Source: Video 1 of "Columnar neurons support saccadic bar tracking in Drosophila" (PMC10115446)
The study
The authors use two-photon calcium imaging, plus silencing and optogenetic activation in tethered flying flies, to test what T3 cells, a columnar neuron type of the optic lobe, do in vision and in tracking vertical bars.

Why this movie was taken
It is part of the basic description of T3 visual responses. A head-fixed adult female Drosophila melanogaster expresses the calcium sensor GCaMP6f in T3 neurons (brighter when calcium rises). The caption says T3 dendrites are filmed; the paper places these in layer 9 of the medulla. The right optic lobe is imaged while an LED display shows a bright vertical bar moving back to front at 90° per second in the right visual field, the same side as the recording. Single panel, false colour: dark blue appears low, cyan to green-yellow higher (no colour bar). The methods give single-plane imaging at about 10 Hz; playback speed, scale and bar timing are not marked in the frames shown, and many frames are repeats.

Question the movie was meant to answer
Does calcium signal in T3 dendrites change when a bar moves across the visual field, and if so where and when?

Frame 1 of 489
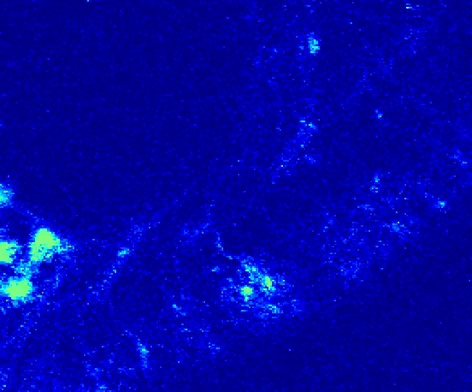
T3 neurons are small columnar cells of the fly's optic lobe. From other work, each has a dendrite in the proximal medulla (layer 9) that samples about one retinotopic column, a thin neurite leading to a cell body outside the neuropil, and an axon ending in the lobula. T3 cells respond to both brightening and darkening, and local inhibition is thought to favour small objects and edges over wide-field change. Because neighbouring columns view neighbouring points in space, a bar moving back to front should excite T3 dendrites in sequence, with GCaMP6f reporting each cell's calcium rise as a brief brightening.

At this moment the array looks mostly quiet. GCaMP6f signal is faint and patchy along the neuropil, and no continuous group of columns is lit. One compact cluster of fine puncta, joined by a thin process, is brighter; it could be dendritic arbors with higher resting calcium, stronger sensor expression or better focus, or an early response. The brightest rounded profiles, at the edge of the field, are probably cell bodies, whose cytoplasmic volume holds much sensor, so their brightness need not mean activity. With bar timing unmarked, I take this as a provisional baseline; only changes at the same sites can reveal responses.

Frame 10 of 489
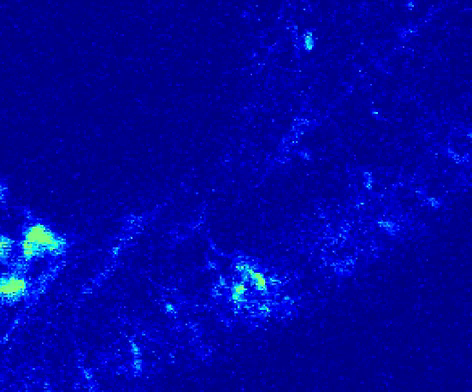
The T3 array stays quiet: no dendritic column brightens and holds above the flicker, and no activity passes from one column to its neighbours, so the baseline reading stands. Either the bar has not yet reached the part of visual space these columns sample, or any response is too weak to see in this plane.

The bright cluster of puncta keeps its thin process and much the same GCaMP6f signal throughout. That weakens the early-response reading and favours higher resting calcium, more sensor or better focus, though with few distinct time points a sustained response is not excluded. The probable cell bodies also stay bright, as sensor-rich cytoplasm would.

Cell bodies, neurites and puncta all shift together by a small amount, probably because the brain moves slightly in the head-fixed fly, so the partial loss of cell bodies at the edge is not a fall in calcium.

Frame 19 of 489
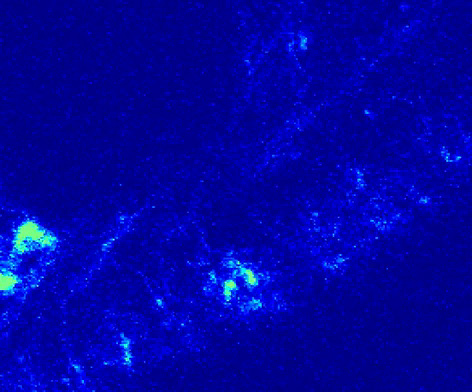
The T3 dendrites still show no response: no group of columns brightens together, and no calcium signal passes from one column to the next. The bright cluster keeps the same internal pattern of puncta, and the short process near it and the probable cell bodies hold their GCaMP6f signal, which supports a stable resting level over an early response. One small isolated punctum, far from the cluster, becomes dimmer and more diffuse, but it does so alone while the whole tissue keeps drifting in one direction, so a slight focus change is at least as likely as a calcium fall.

A bar at 90° per second crosses the roughly 5° between neighbouring columns in about 55 ms, less than one imaging frame at 10 Hz. GCaMP6f usually decays over hundreds of milliseconds, so a real response should outlast the bar's passage and probably appear in several neighbouring columns at once. Nothing like that is visible yet.

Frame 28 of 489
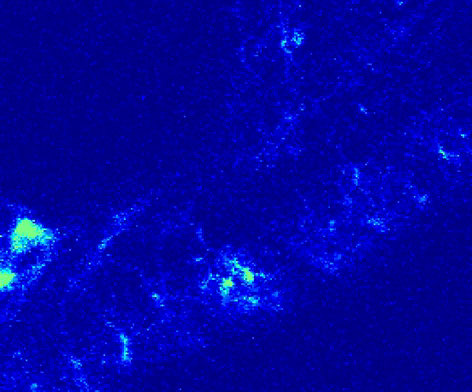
The T3 dendrites still show no bar response: the bright cluster holds its pattern and GCaMP6f level, and no neighbouring columns brighten together or in sequence.

The clearest change lies outside the dendritic layer, among the fine neurites on its inner side. There the isolated punctum that dimmed earlier resolves into a pair, with a short process appearing below it, and the pair then stays with slight fading. A weak local calcium rise in one neurite is possible. However, the total signal around the pair flickers and ends no higher than it began, the whole tissue is still drifting, and a newly resolved outline is what a neurite moving into focus would show. A bar sweeping the retinotopic map should instead recruit the dendrites of several columns, and those stay at their faint level.

These frames therefore mainly extend the resting baseline against which a later response can be judged.

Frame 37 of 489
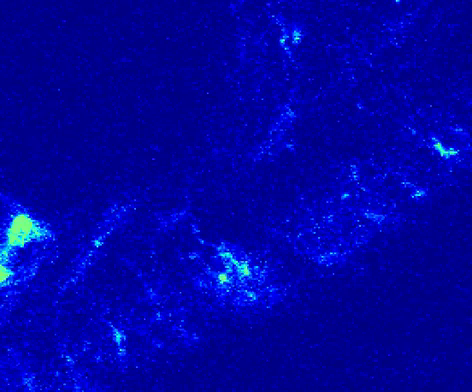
The T3 array still shows no bar response: no set of neighbouring columns brightens together, and no calcium signal travels along the retinotopic map. One short, branched process at the outer side of the array does stand out. It dims slightly at first, then becomes brighter and more continuous, and stays so to the end of the interval. A local calcium rise in one T3 arbor is possible, since a dendrite can be active on its own, but the faint columns around it barely change.

A shift of the imaging plane through the tissue is at least as likely. Over the same period the bright cluster loses some of its punctate signal while the thin process entering it becomes clearer, another short process dims, and the whole tissue moves slightly. Gains in one arbor and losses in others fit different parts of the dendrites entering and leaving focus. A fall back to the resting level at this same site, without movement, would favour calcium.

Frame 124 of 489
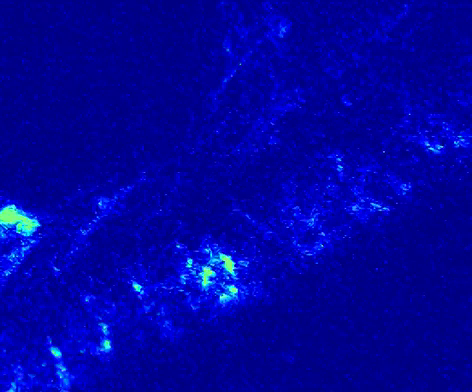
The T3 dendrites now respond as a retinotopic array, and they do so twice. After a quiet stretch, dendrites at the end farthest from the probable cell bodies begin to brighten near frame 58 and peak at about frames 64 to 70. The central cluster and the columns nearer the cell bodies peak just after, as the first group fades. The same wave returns from about frame 97, with far peaks at 103 to 106 and the cluster at 109, and by the current frame the far group is almost back to rest.

This order fits the bar exciting columns one after another. T3 cell bodies lie posterior to the medulla, and the rear visual field maps to the anterior medulla [PMC6797552], so the far, first-responding end should view the rear field, as a back-to-front bar requires. The fast rise and slower fall fit calcium entry followed by GCaMP6f decay and calcium clearance. Simultaneous wide-field drive would not give this lag. The tissue is still settling during the first wave but almost still during the second, so a focus shift cannot explain the repeat.

The cluster therefore has both a high resting signal and a response. The outer process I put down to a focus shift belongs to a responsive dendrite, although its earlier brightening remains ambiguous.

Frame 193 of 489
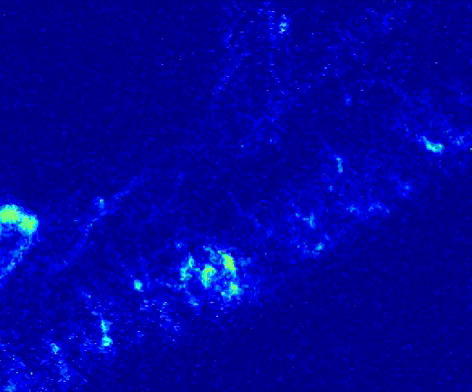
The T3 array responds twice more in the same order, which makes spontaneous activity an unlikely explanation and fits repeated passes of the bar. The far group peaks near frames 139 to 145 and again near 178 to 181, and the central cluster and columns nearer the cell bodies follow one to two imaged frames later. Successive waves are about 37 to 39 movie frames apart. Each image is held for three movie frames, so at 10 Hz imaging the interval is about 1.2 to 1.3 s, long enough for a bar at 90° per second to travel about 110 to 115°. By now most of the far group is nearly at rest, though its outermost arbor and the cluster stay brighter.

The sequence is not perfectly smooth. The outermost arbor leads and the arbors beside the cluster come last, but one arbor just inward of the outermost rises slightly after its neighbour nearer the cluster. A single oblique plane may cut columns that are not ordered by azimuth, or cells may differ in sensitivity.

Fine neurites on the inner side of the layer brighten weakly with the far group and then fade. They are probably T3 axons or connecting neurites, so the calcium signal is not confined to the dendrites. The probable cell bodies show no matching transient.

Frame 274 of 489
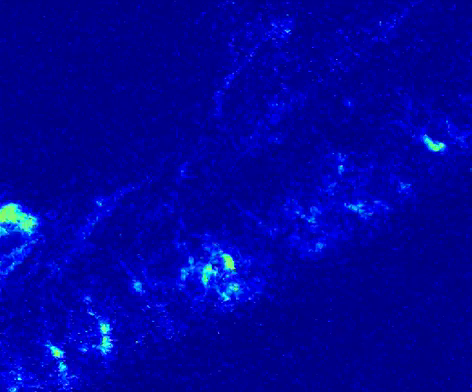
The T3 array responds twice more in the same group order, with far peaks near frames 214 to 220 and 253 to 256, strengthening the case that each bar pass drives these dendrites. The far group brightens about as much as in earlier passes, so repetition about every 1.3 s (at 10 Hz) has not visibly fatigued it. In the later wave the outermost arbor begins to brighten, and the rest of the far group joins it about one imaged frame later. The central cluster and the columns nearer the cell bodies then brighten most strongly as the far group fades.

The arbor just inward of the outermost again rises slightly after its neighbour nearer the cluster. Its delay has now recurred in every pass, so it probably reflects that cell's place in the map or its sensitivity and is not just noise.

Most far arbors rise and fall within about two imaged frames each way, so their calcium drive is probably brief. The outermost arbor starts first yet stays raised longest; a larger calcium load or slower clearance could explain this, as could more sensor there. The columns nearest the cell bodies are still decaying, while the cell bodies show no clear transient. Their slight dip during the first of these waves comes with a shift of the tissue.

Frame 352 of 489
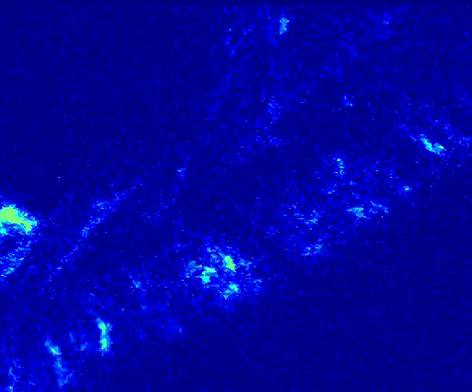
The T3 array responds to what are most likely two more bar passes, with far peaks near frames 289 to 292 and 325 to 331, and the far group resolves into a sequence. From rest, the outermost arbor brightens first, and the next arbors inward follow about one imaged frame later. The arbor beside the cluster peaks after them, the cluster one imaged frame after that, and a column nearer the cell bodies peaks another imaged frame later, while the outer arbors are already fading. This finer order supports a retinotopic sweep, with only the one arbor near the outer end slightly out of step.

If imaging runs at 10 Hz, the roughly three-frame spread from the outermost arbor to the cluster corresponds to about 27° of bar travel, or five or so columns, which is plausible for this span.

In the later wave the column closest to the cell bodies dims while its neighbour brightens. Surround inhibition could do this, but the tissue shifts at the same time and the near side of the cluster loses its usual peak, whereas in the wave before, with less movement, both columns brighten. Loss of focus is therefore the better explanation. The far group is now nearly at rest again, ready to be driven anew.

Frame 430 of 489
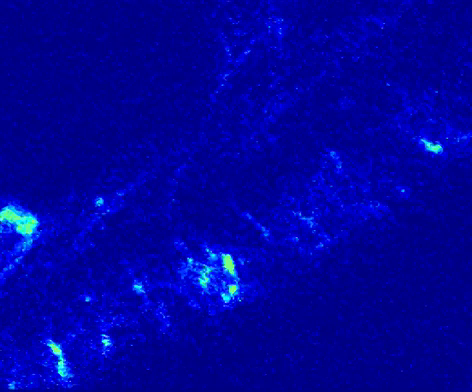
The T3 array first responds with another full sweep and then with a fragment of one. Near frame 358 the outermost arbor leads, the far group peaks at about frames 364 to 367, and the cluster and columns nearer the cell bodies follow. About 37 movie frames later, when the next sweep is due, the outermost arbor and a small process just beyond it brighten on schedule, but the wave goes no further. A few far arbors nearer the cluster brighten only weakly and briefly, and the central cluster shows no later peak. The tissue is almost still, so a focus change is unlikely.

The correct timing argues against spontaneous activity and suggests that a new pass began and did not continue, for example because the bar stopped or disappeared near the rear of its path; unmarked bar timing leaves this a guess. The outermost arbor stays high for about six imaged frames, longer than in the full sweeps, then falls to its earlier resting level by now. Prolonged input fits this better than slow clearance alone, because the same arbor recovered sooner after each full sweep.

The column closest to the cell bodies is now brighter than at frame 352 while its neighbour is dimmer. That neighbour brightened with the full sweep and then decayed, so this reversal gives no firm evidence for surround inhibition.

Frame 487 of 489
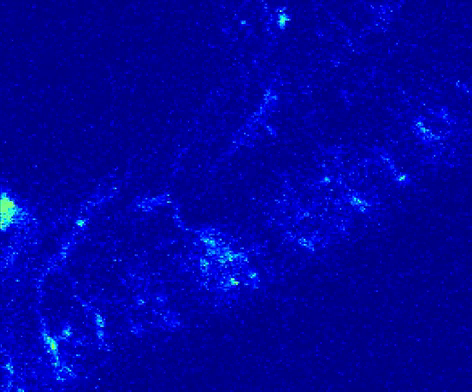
The T3 dendrites show no further bar response: the far group stays faint, with no sweep toward the cluster. At the earlier rhythm another wave was due near frame 433, and none comes, so bar passes over these columns have probably stopped, although bar timing is unmarked.

Most of what changes fits tissue movement. The central cluster loses its brightest profiles and becomes a field of finer puncta, while the thin process entering it and neurites near the cell bodies become clearer. At the same time, the probable cell body shifts partly out of view. When the tissue moves partway back, the cluster and the column nearest the cell bodies briefly brighten again. That makes a focus shift the better explanation for such changes between neighbouring columns, leaving surround inhibition unsupported here.

The outermost arbor, which had fallen to its resting level before any movement, holds that level at first and then dims a little more as the tissue shifts near frame 451. This last dimming is probably focus, but the earlier slow fall can still be read as calcium leaving a strongly driven arbor.

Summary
T3 neurons sample neighbouring points in space through dendrites in medulla layer 9, so a moving bar should excite them in retinotopic order. I saw no clear response through frame 37. From about frame 58, nine full waves of GCaMP6f signal passed from the dendrites farthest from the probable cell bodies to the central cluster and the columns nearer those cell bodies. Their far-group peaks fall near frames 64, 103, 139, 178, 214, 253, 289, 328 and 364, each followed by a fall toward rest. The interval averages 37 to 38 movie frames, or 12 to 13 imaged frames (about 1.25 s if imaging runs at 10 Hz). Near frame 395 a tenth event began on schedule in the outermost arbor but did not spread, and by frame 487 the array was mostly quiet.

The far group responded about as strongly in the last wave as in the first, so there is no visible fatigue. Drift in the first 70 or so frames, and shorter shifts near frames 205 to 230, 280 to 310, 330 and after 450, change which branches are in focus. Several waves occurred with almost no movement.

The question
Yes for when and where; the link to the bar is inferred. T3 dendritic calcium rises in every wave. After aligning the tissue, the outermost arbor leads the middle far arbors by about one imaged frame. The arbor beside the cluster follows them by about one, the cluster by about two, and a column nearer the cell bodies by about three. The whole spread is a little under 0.4 s at 10 Hz, or roughly 33° of bar travel. One arbor near the outer end rises slightly out of order in every wave. T3 cell bodies lie posterior to the medulla and the rear visual field maps to anterior medulla [PMC6797552], so a wave travelling toward the cell bodies is the direction a back-to-front bar should give. Nine regular repeats argue against spontaneous activity or a focus shift. The movie does not mark the bar, so latency, matched visual positions and causation remain inferred. Without a reversed sweep, it cannot test direction preference.

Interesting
1. The tenth event reached only the outermost arbor and the process beside it, at the time the next sweep was due. That arbor stayed high for about six imaged frames and then fell to rest while the tissue was still. A pass that began and stopped, with the bar halting or vanishing near the rear of its path, would do this. I have moderate confidence in the timing and low confidence in the cause. Marked bar timing, and a bar held still at the rear edge, would test it.

2. Fine neurites on the inner side of the layer brighten weakly with the waves, whereas the probable cell bodies show no transient. Calcium signals may reach the neurites or axons but not the cell body, which a thin neurite could isolate. I have low confidence: the brightest cell body areas sit near the display ceiling, their dimmer parts are noisy, and they may belong to other columns. Raw intensities from the dendrite, axon and cell body of one sparsely labelled T3 cell would test it.

3. The central cluster combines high resting signal with responses. Higher resting calcium would suggest tonic input, but uneven expression or focus is at least as likely. Volumetric ratiometric imaging, with synaptic input blocked, would separate these.

